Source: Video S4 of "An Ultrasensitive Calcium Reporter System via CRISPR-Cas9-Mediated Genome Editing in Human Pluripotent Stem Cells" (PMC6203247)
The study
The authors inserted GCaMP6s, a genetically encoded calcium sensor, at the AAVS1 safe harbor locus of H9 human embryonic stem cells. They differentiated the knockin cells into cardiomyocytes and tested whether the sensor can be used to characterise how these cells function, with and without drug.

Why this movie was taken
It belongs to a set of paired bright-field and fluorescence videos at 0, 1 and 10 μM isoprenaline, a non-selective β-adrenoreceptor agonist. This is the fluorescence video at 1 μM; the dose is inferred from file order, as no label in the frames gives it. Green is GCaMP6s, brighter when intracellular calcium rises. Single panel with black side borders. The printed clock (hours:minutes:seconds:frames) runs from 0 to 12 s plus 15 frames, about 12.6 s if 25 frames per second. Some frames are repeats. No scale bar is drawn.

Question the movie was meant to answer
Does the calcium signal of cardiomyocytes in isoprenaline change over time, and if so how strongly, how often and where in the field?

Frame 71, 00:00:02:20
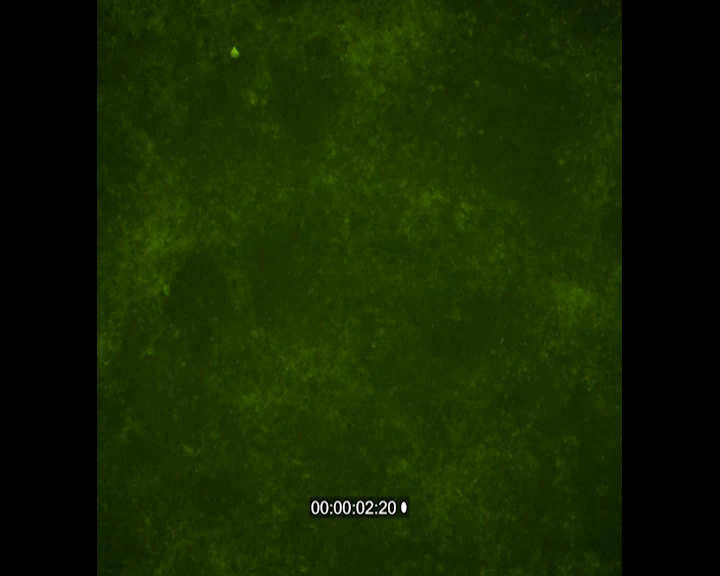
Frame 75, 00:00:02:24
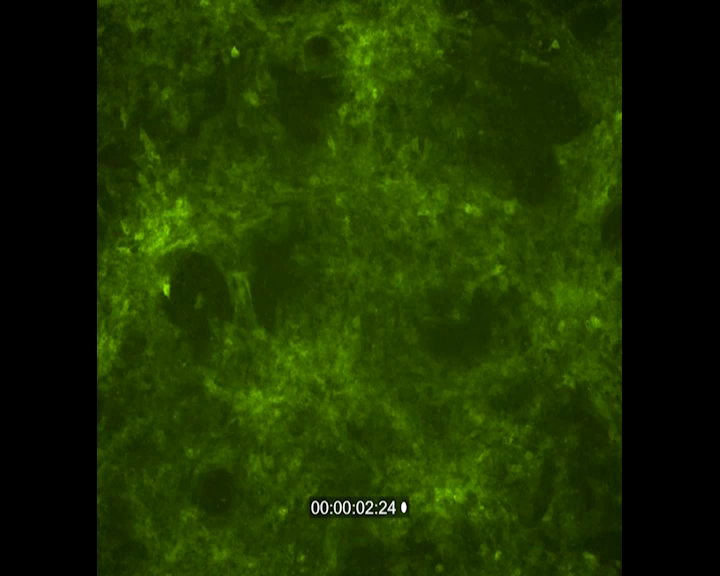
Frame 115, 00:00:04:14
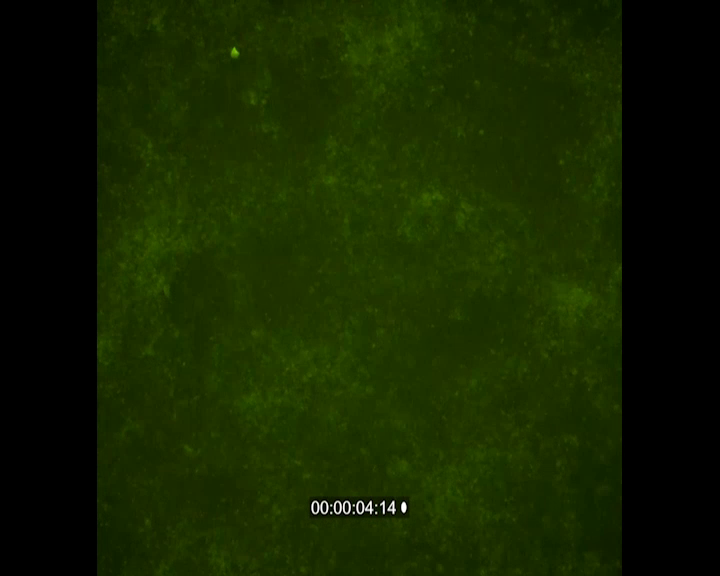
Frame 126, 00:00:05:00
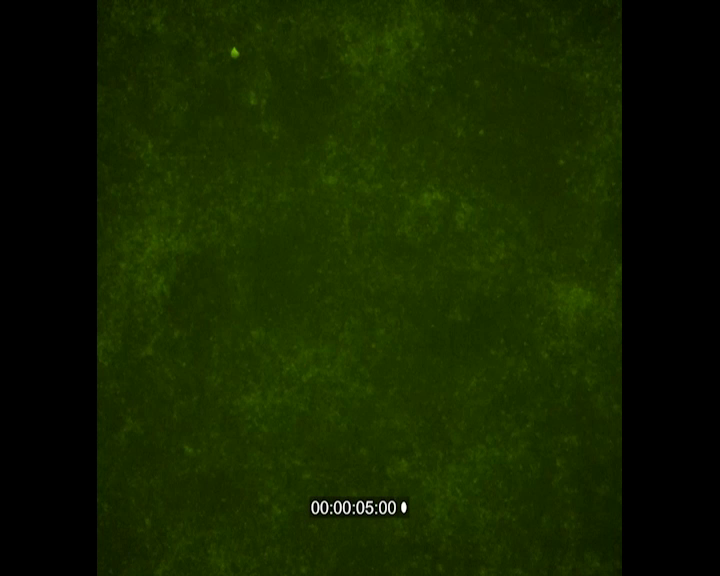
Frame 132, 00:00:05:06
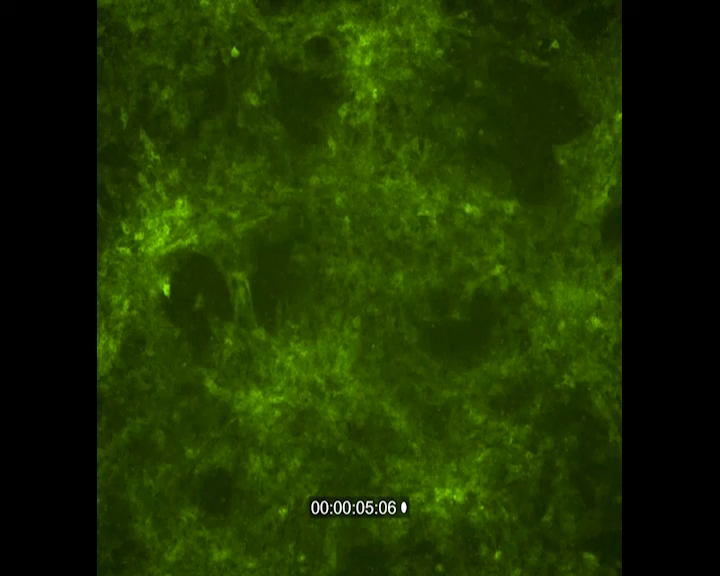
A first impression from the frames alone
An apparently isolated cell follows every beat but with a delayed transient. The cell stands in a tissue-free gap with no visible contact with the sheet, yet it fires once per sheet beat. It is barely visible at frame 73 when its surroundings are bright, clear by frame 82, and still distinct at frames 91 and 154 when the strand has faded. Earlier notes, scaled to its own peak, give about a third of its rise at 07:09 against half in the leading patches, and about 60% left at 08:00 when the field is near half. Late rise plus late fall suggests a shifted transient rather than only a longer one. One-to-one following implies a hidden link: a thin process, a non-myocyte bridge, or mechanical activation by the contracting rim. An independent pacemaker would be unlikely to stay locked at a fixed delay unless it were coupled.

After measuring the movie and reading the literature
Gap heart cell beats in step, but slower
One small cell in a hole in a sheet of lab-grown human heart cells lit up with calcium on all 15 recorded beats of the sheet; its signal is better described as slower than as simply delayed, and faint lines in bright-field images may be its link to the sheet.

Heart cells in a sheet beat together because current passes between touching neighbours. The first reader saw a cell alone in a hole that flashed with every beat, late, and asked what hidden link drives it.

The link itself cannot be tested here: there is no stain, no blocker and no fast recording of this field. What can be tested is the signal. One cell follows 15 of 15 sheet beats in three fluorescence movies of one field, at no drug and two isoprenaline doses, while the beat interval nearly halves. It rises 24-28 grey levels over a nearly flat gap, does not move, and dim pixels in general are not late. So the observation holds, for one cell.

The interpretation holds only in part. The first reader took late rise plus late fall to mean a shifted transient. Slowing the local sheet trace by about 100 ms leaves about half the misfit of the best shift and wins in 15 of 15 beats; synthetic shifted traces were never mistaken for slowed ones. Against a purely slowed signal, threshold onset is 2-3 frames later in 4 of 14 beats and earlier in none, and joint fits drift to slightly negative delays, so the model is approximate. A true delay shorter than one image may exist as well.

Isolation is doubtful rather than disproved. Bright-field averages show lines meeting at the cell and reaching the rim in all three movies, judged by eye, but no bridge lights up in fluorescence. In another field of the study, troponin-positive strands cross holes with little GCaMP.

The cell is among the slowest in the field (99.5th percentile of pixels), but 19 other patches come close, 8 of them away from masked gaps. Slowness repeats across doses (r 0.82-0.89). Very slow pixels are commoner near gaps, yet average lag there is slightly lower. A gap is not required for slowness.

The likeliest account is a coupled cell with slower calcium or sensor response. Mechanical triggering is unlikely: the cell starts within 0.12 s of the sheet, whereas the source puts strain 0.33-0.44 s after calcium, though from separate recordings; in another system synchrony survives a contraction block (PMC9970973). Cell identity, contact and cause of slowing are untested.

The source shows the cell in Fig 4A without comment and plots only mean traces. Rate-locked stem-cell cardiomyocytes with different waveforms are known for voltage (PMC4700458); what is left is one more example.

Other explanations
1) Pure delayed conduction through a poor junction (about 10%): locked beating and 4 of 14 later onsets fit; 15 of 15 beat fits favour slowing. Published single-fibroblast bridges delay by 0.7-6 ms and two by 11 ms (PMC3123623), far below 70-85 ms, but those are action potentials. A delay under one image, in addition to slowing, remains open. 2) Mechanical triggering by the rim (about 5%): the source puts calcium 0.33-0.44 s ahead of strain at 0 and 10 uM, whereas this cell starts within 3 video frames (0.12 s) of the sheet in 14 of 14 beats. Bright field and fluorescence are separate recordings, so that lead is not simultaneous, and no contraction block was done. 3) Artefact, i.e. haze, codec, repeats or motion (about 5%): gap nearly flat, dim pixels not late, synthetic controls pass, lag repeats in three files. Three-dimensional origin of the light was not testable. 4) Independent pacemaker (about 3%): 15 of 15 beats locked while the sheet interval nearly halves. 5) Drive with no contact, e.g. ephaptic (about 2%): untested. Cell identity is a separate question: an active myocyte or a passively driven non-myocyte both remain open; amplitude similar to the adjoining strand (about 28 and 29 levels) is weak evidence for a myocyte, since grey level also depends on sensor amount.

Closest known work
Nearest, PMC4700458 (opened): hESC-cardiomyocyte clusters paced at one rate contain regions with different action potential shapes. Same: kinetics differ among rate-locked cells. Differs: voltage, spatially filtered, regions not a gap cell. Left as new: only one further example, in calcium, for a cell in a gap. PMC9970973 (opened): hiPSC-CM and adult myocyte co-cultures synchronise calcium, 35% coupled in control and 36% with para-nitroblebbistatin. Same: synchrony without contraction; differs: two-species co-culture, electrical coupling studied directly. PMC3123623 (opened): fibroblast-bridged cardiomyocytes synchronise with ms delay; differs: electrodes, no calcium shape. PMC5138832 (opened): slow GCaMP kinetics distort calcium transients. PMC8260473 (opened): per-cell calcium analysis; asks for at least 25, ideally 40-100 fps. Abstracts only: PMC7648847 and PMC5833423 (nanotubes between cardiac cells), PMC8178324 (beat intervals of isolated cells and clusters).

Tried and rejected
Pure shift: worse than slowing in 15 of 15 beats, with synthetic controls. Dimness or codec bias, motion, haze from the sheet: not supported. Uniqueness of the cell: rejected by 19 other slow patches, though it is still among the slowest. Slower average kinetics near gaps: not found; mean lag there is slightly lower. Lit bridge in fluorescence: looked for, not found. The west-rim reference failed at 0 uM because the fixed box missed the tissue after a 10 px field shift; the local and whole-sheet references were used instead. Not done: simulating threshold onset for a slowed trace, and mixed delay plus slowing.

